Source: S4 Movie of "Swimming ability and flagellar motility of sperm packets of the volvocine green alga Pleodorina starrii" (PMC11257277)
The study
The authors film three flagellated forms of a male strain of the colonial green alga Pleodorina starrii (asexual colonies, sperm packets, which are bundles of male gametes, and single sperm released from packets) and compare how they swim and how their flagella beat. Sperm packets are induced by moving colonies to medium without nitrogen.

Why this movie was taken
It shows one single sperm after its packet has come apart. Each sperm is described as an elongated cell with two flagella. The image is label-free dark-field microscopy (10× objective): cell body and flagella look bright on black because they scatter light; there is no fluorescent marker. Single panel, 200 frames. Flagellar movement was recorded at 1,000 frames per second in this study, which would make frames 1 ms apart; playback is 1/50 of real speed. No clock is printed. Scale bar 10 µm. The caption does not say whether the strain is P7 or its male offspring.

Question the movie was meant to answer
How do the two flagella of a single sperm move, what shapes do they take, how do their movements relate to each other, and does the cell change position?

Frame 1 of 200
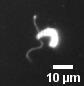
This is a single male gamete of *Pleodorina starrii*, freed from its packet: an elongated cell that must carry itself with just two flagella. In related green algae such as *Chlamydomonas*, dynein motors slide the microtubule doublets of each 9+2 axoneme, and structural links turn sliding into travelling bends. Those axonemes can make an asymmetric, breaststroke-like ciliary beat or, at raised calcium, a more symmetric undulating wave. The movie asks which shapes these sperm flagella use, whether the pair is coordinated, and whether beating moves the cell. If the beat is near *Chlamydomonas* rates (roughly 50 Hz), about 200 ms should cover some ten cycles.

The cell body is now strongly curved into a hook, and both flagella leave near its narrower end, presumably the anterior, on opposite sides. One flagellum carries two opposite bends along roughly 17 µm, as expected if a wave occupies its length. The other shows only about 8 µm, gently curved and ending in a bright spot. Its distal part probably turns toward the viewing axis or folds back, so it need not be shorter; a swollen tip is also possible. The unlike shapes suggest the two are not mirror images at this instant, but one frame cannot show beat direction, phase or swimming.

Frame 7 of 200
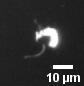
The sperm is sending bends from base to tip along its clearest flagellum, the direction expected when dynein-driven sliding is activated in sequence along the axoneme. Over about 6 ms, the distal bend runs off the tip, and the opposite bend behind it broadens and shifts outward by a few micrometres, leaving one open arc where there was an S.

At the cell's anterior tip, two short arms spread to opposite sides, giving it a fishtail outline. They are probably the flagellar bases starting their next bends nearly together, which would suggest coordination. The gap between this tip and the visible arc probably marks flagellum out of focus rather than a break. The partner dims and its visible end draws toward the body, likely as it leaves the focal plane, so the beat seems three-dimensional. Its bright end spot is gone within about 2 ms, which argues against a swollen tip.

The body stays in place, so this fraction of a beat produces no visible displacement.

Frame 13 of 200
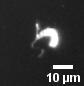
The sperm is launching a new bend along each flagellum at almost the same time, which strengthens the earlier guess of coordination. The two short arms at its anterior tip extend together over 6 ms, from about 2 µm to roughly 5-6 µm, or 0.5-0.7 µm per ms. The axonemes are not growing: the visible arm ends probably mark the leading bends moving distally. The upper arm's bright end, with a faint strand running back toward the body, fits a flagellum that turns sharply there.

The older arc on the lower flagellum moves about 3 µm farther out while its distal part fades in place within about 2 ms, so the tip probably leaves the focal plane, as the partner's distal part also seems to do. Paired initiation alone cannot separate a breaststroke from an undulating wave.

The body still holds position. Free *Chlamydomonas* cells would move about a micrometre in 12 ms, so this sperm may be attached or producing little net thrust.

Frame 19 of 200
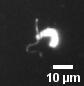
The sperm carries its paired bends farther outward and seems to start opposite bends behind them, so the pattern now looks more like an undulating wave than a breaststroke, although a breaststroke also sends bends from base to tip. On the lower flagellum, the main bend advances about 3 µm in 6 ms, while the stretch next to the body curves the other way. The dark gap fills in along a continuous path of about 16 µm, confirming that the detached arc belonged to this flagellum and had been joined to it out of focus; its distal part is now dimming again.

The partner's bright end moves outward about 2.5 µm at the same time and narrows to a spot, probably a bend turning along the viewing axis. Neither flagellum has yet returned to its shape at frame 1: the lower one's outer bend is about 6 µm from the anterior instead of 8 µm, and its older bend is still folded below it. One cycle therefore takes longer than 18 ms (less than about 55 Hz). The cell body has not visibly moved, so most of a cycle has produced little net displacement.

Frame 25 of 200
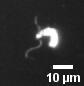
The sperm now bends the base of each flagellum back toward its body on both sides at once, so the pair looks close to mirror-symmetric near the cell. Behind the outgoing bends, a new opposite bend grows on each: the lower flagellum's proximal curve deepens and moves about 2 µm outward as its distal bend advances about 3 µm, while the nearly straight partner becomes a shallow S. Such successive opposite bends fit undulating waves, probably with alternating dynein activity on opposing sides of each axoneme. They do not exclude a breaststroke, because in *Chlamydomonas* that beat is also a travelling wave, added to a constant curvature (PMC4924999).

The partner's end spot persists for about 4 ms, then fades as its distal part dims, consistent with a bend turning out of focus.

The partner loses this spot about 21 ms after it last did so (roughly 48 Hz). The lower flagellum is only now back near its frame 1 shape, after about 24 ms (roughly 40 Hz), so the two may already run at different rates. The body still makes no clear advance, so attachment and weak net thrust both remain possible.

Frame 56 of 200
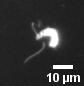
The sperm repeats the same outward-travelling bends, but its two flagella fall progressively out of step. The upper flagellum regains its short anterior arm about 21 ms after the previous one, then its longer arm with a faint distal strand, giving roughly 48 Hz, near the *Chlamydomonas* range. The lower flagellum takes about 26 ms to return to its long, open curve. In the first beat its new arm followed the upper one by about 4 ms, and in the next by about 7 ms; now the upper arm is 8 ms old and spans about 6 µm while the lower flagellum has no visible new arm. The near-simultaneous start at frames 7-13 was therefore not a fixed lock. Different dynein activity and weak coupling at the bases could cause this growing lag.

The upper flagellum's faint strand is probably its own distal part, looping out of focus as the lower one does, supporting a three-dimensional wave. The body has not advanced in 55 ms, when a free *Chlamydomonas* would cover several micrometres, making attachment likelier.

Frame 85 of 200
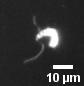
The sperm's two flagella beat at different rates, so they drift through one another's phase rather than keep a fixed lag. Over 29 ms the lower flagellum goes only slightly beyond one full cycle, returning to its long open curve after about 27 ms (roughly 37 Hz). The upper flagellum repeats its states about every 20 ms (near 50 Hz) and is now roughly half a cycle past where it was. The lower flagellum's new arm appears about 15 ms after the upper one started its own, and only 2-3 ms before the upper starts the next, so the lag has grown to most of an upper cycle.

In *Chlamydomonas*, the two flagella have different intrinsic frequencies yet normally stay in synchrony (PMC3973360), helped by a mechanical link at their bases (PMC11098555); here that coupling is probably weak or absent, though a surface could also slow one flagellum.

The lower flagellum carries its new bend from about 4 to 11 µm from the anterior in 14 ms, with opposite bends before and behind it, supporting an undulating wave. The body still has not moved from its place, fitting attachment, although unsynchronised thrust could also limit progress.

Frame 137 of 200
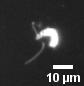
The sperm's two axonemes keep their own fairly steady rhythms, so one flagellum now seems to have lapped the other. In 52 ms the lower one completes almost exactly two cycles (26-27 ms each, about 37 Hz), while the upper one completes about two and a half (20-21 ms each, near 49 Hz). The pair therefore returns to its joint state at frame 56: the upper arm extends with a faint returning strand as the lower flagellum forms its open curve. Three lower cycles against four upper ones in 81 ms fits continued drift, with little sign of basal coupling holding them together.

The lower flagellum's second beat follows a different path. Its old distal part stays in view instead of fading, rejoins the new bend after a brief gap, and then straightens into a nearly straight line about 15 µm long before the open curve returns. The plane of this beat was probably turned relative to the focal plane, which supports a three-dimensional beat.

The body makes no net advance, but it rocks by about 0.2-0.3 µm at the hook and about twice that nearer the anterior, at the frequencies of both flagella. Their forces therefore reach the body and something holds it in place, so attachment is now likelier than cancelling thrust.

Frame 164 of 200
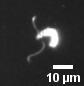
The sperm is still driving its two flagella at different rates, and both rhythms hold. The lower flagellum is almost back at its shape at frame 137 after 27 ms; an outer bend remains near its tip, so this beat takes about 28 ms. Its new arm, however, starts late, about 31 ms after the last one, so the base seems to vary more in timing than the outer wave. The upper flagellum regains its 6 µm arm with the faint strand after about 22 ms, then lengthens to roughly 9 µm. Small beat-to-beat variation in dynein activity, drag or a weak pull from the partner could explain this, and a change of focus could make the new arm appear late. The pair now resembles the shapes described at frame 1, as continued slipping would allow.

About midway, the lower flagellum briefly lies in focus as a folded zigzag of roughly 16 µm, its newest bend linked to the old distal piece. This is good evidence that successive bends travel along one axoneme. That new bend moves from about 3 to 11 µm from the anterior in 18 ms.

The body stays in place, its hook unchanged, so attachment remains likeliest and the bending is confined to the flagella.

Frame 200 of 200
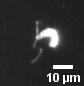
The sperm brings its two flagella back into near-step, then lets them slip apart again. Around frame 170 the upper flagellum starts a new bend and the lower follows about 3 ms later, so both short arms are out together as at frame 7. On the next beat, both short arms briefly show again near frame 192, but the lower one now lags by about 7 ms. By the last frame the upper arm spans about 7 µm and the lower about 5 µm. Near-step starts come about 81 ms apart (near frames 6, 87 and 168), so the early coordination was probably a passing coincidence, as expected for two weakly coupled oscillators.

The upper flagellum starts its arms 20 ms apart and the lower about 25 ms apart. The lower bend travels from about 5 to 11 µm from the anterior in 14 ms, then runs off the tip while an opposite curve follows.

Overall, two travelling, probably three-dimensional waves at different rates give no net displacement in 200 ms, only a rocking of a few tenths of a micrometre, when a free *Chlamydomonas* at 100-200 µm per second (PMC3973360) would cover at least 20 µm. The cell is therefore probably attached, so this movie cannot show how well the sperm swims.

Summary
This isolated *Pleodorina* sperm drives two flagella as separate oscillators that send bends from base to tip while its body stays in place. In *Chlamydomonas*, dynein sliding turned into bending by axonemal links produces such waves, and the same process probably works here. The upper flagellum starts a bend about every 20 ms (about 49 Hz), near frames 6, 27, 48, 67, 87, 108, 128, 148, 169 and 189 in the kymograph, almost without variation; bends travel at roughly 0.5-0.6 µm per ms. The lower one averages about 26.6 ms (37.5 Hz); its outer wave repeats every 25-28 ms, but its new arms appear 23-31 ms apart. The lower arm follows the upper by only 3-4 ms near frames 6-10, 87-90 and 168-171, lags by 5-7 ms on the next beat, and is most of an upper cycle behind after that. The faster flagellum thus gains a full beat about every 81 ms, so frame 137 repeats the joint state of frame 56. Parts of each flagellum fade and return, so the beat is probably three-dimensional. The hooked body shows no net displacement in 200 ms but rocks by 0.2-0.3 µm at the frequencies of both flagella, more near the anterior, so it is probably attached.

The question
The movie answers this partly. It clearly shows outward-travelling bends (frames 1-25 and the kymograph) and two flagella without a fixed phase (compare frames 13, 56, 137 and 200). It answers the waveform less well. Traced through one beat (frames 67-93), the roughly 16 µm lower flagellum bends both ways and its average line is nearly straight, which fits an undulating wave better than an asymmetric breaststroke with its constant curvature (PMC4924999). This is one beat seen in projection. The upper flagellum is too often out of focus to judge, and its short forward arms with trailing distal parts could still be a recovery stroke. The cell does not change position. A stationary speck nearby shows that the view was not following it, but probable attachment means that this says little about free swimming.

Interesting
1. Each flagellum seems to feel its partner's phase. The upper arm leans away from the body at frames 56 and 137 but stands more upright at frames 13, 95, 182 and 200. The lower flagellum's longest waits between arms (about 31 ms, frames 34-65 and 115-146) also recur 81 ms apart, at the same relative phase. Fluid flow or the rocking of the anterior could couple them without locking their rhythm. Moderate confidence for the lean, low for the waits (two cases, and focus affects when an arm appears); track base angles against phase difference, then remove one flagellum.

2. The frequencies differ by about 1.3-fold, resembling *Chlamydomonas*, whose trans flagellum beats 30-40% faster than the cis in reactivated cell models (PMC3973360). Sperm may retain this difference with weak basal coupling, or a surface may slow one flagellum. The difference is clear, its cause uncertain; film free and pipette-held sperm with eyespot or basal-body markers.

3. The hook is probably a normal shape of the freed sperm rather than a product of adhesion. In the study's packet-dissociation movie, freed sperm are also curved, and one keeps a C shape while its orientation turns round; another stays almost in place while its flagella move. A curved body might make free sperm swim in circles. Moderate confidence for the shape, low for its effect; compare body curvature with path curvature in free sperm.

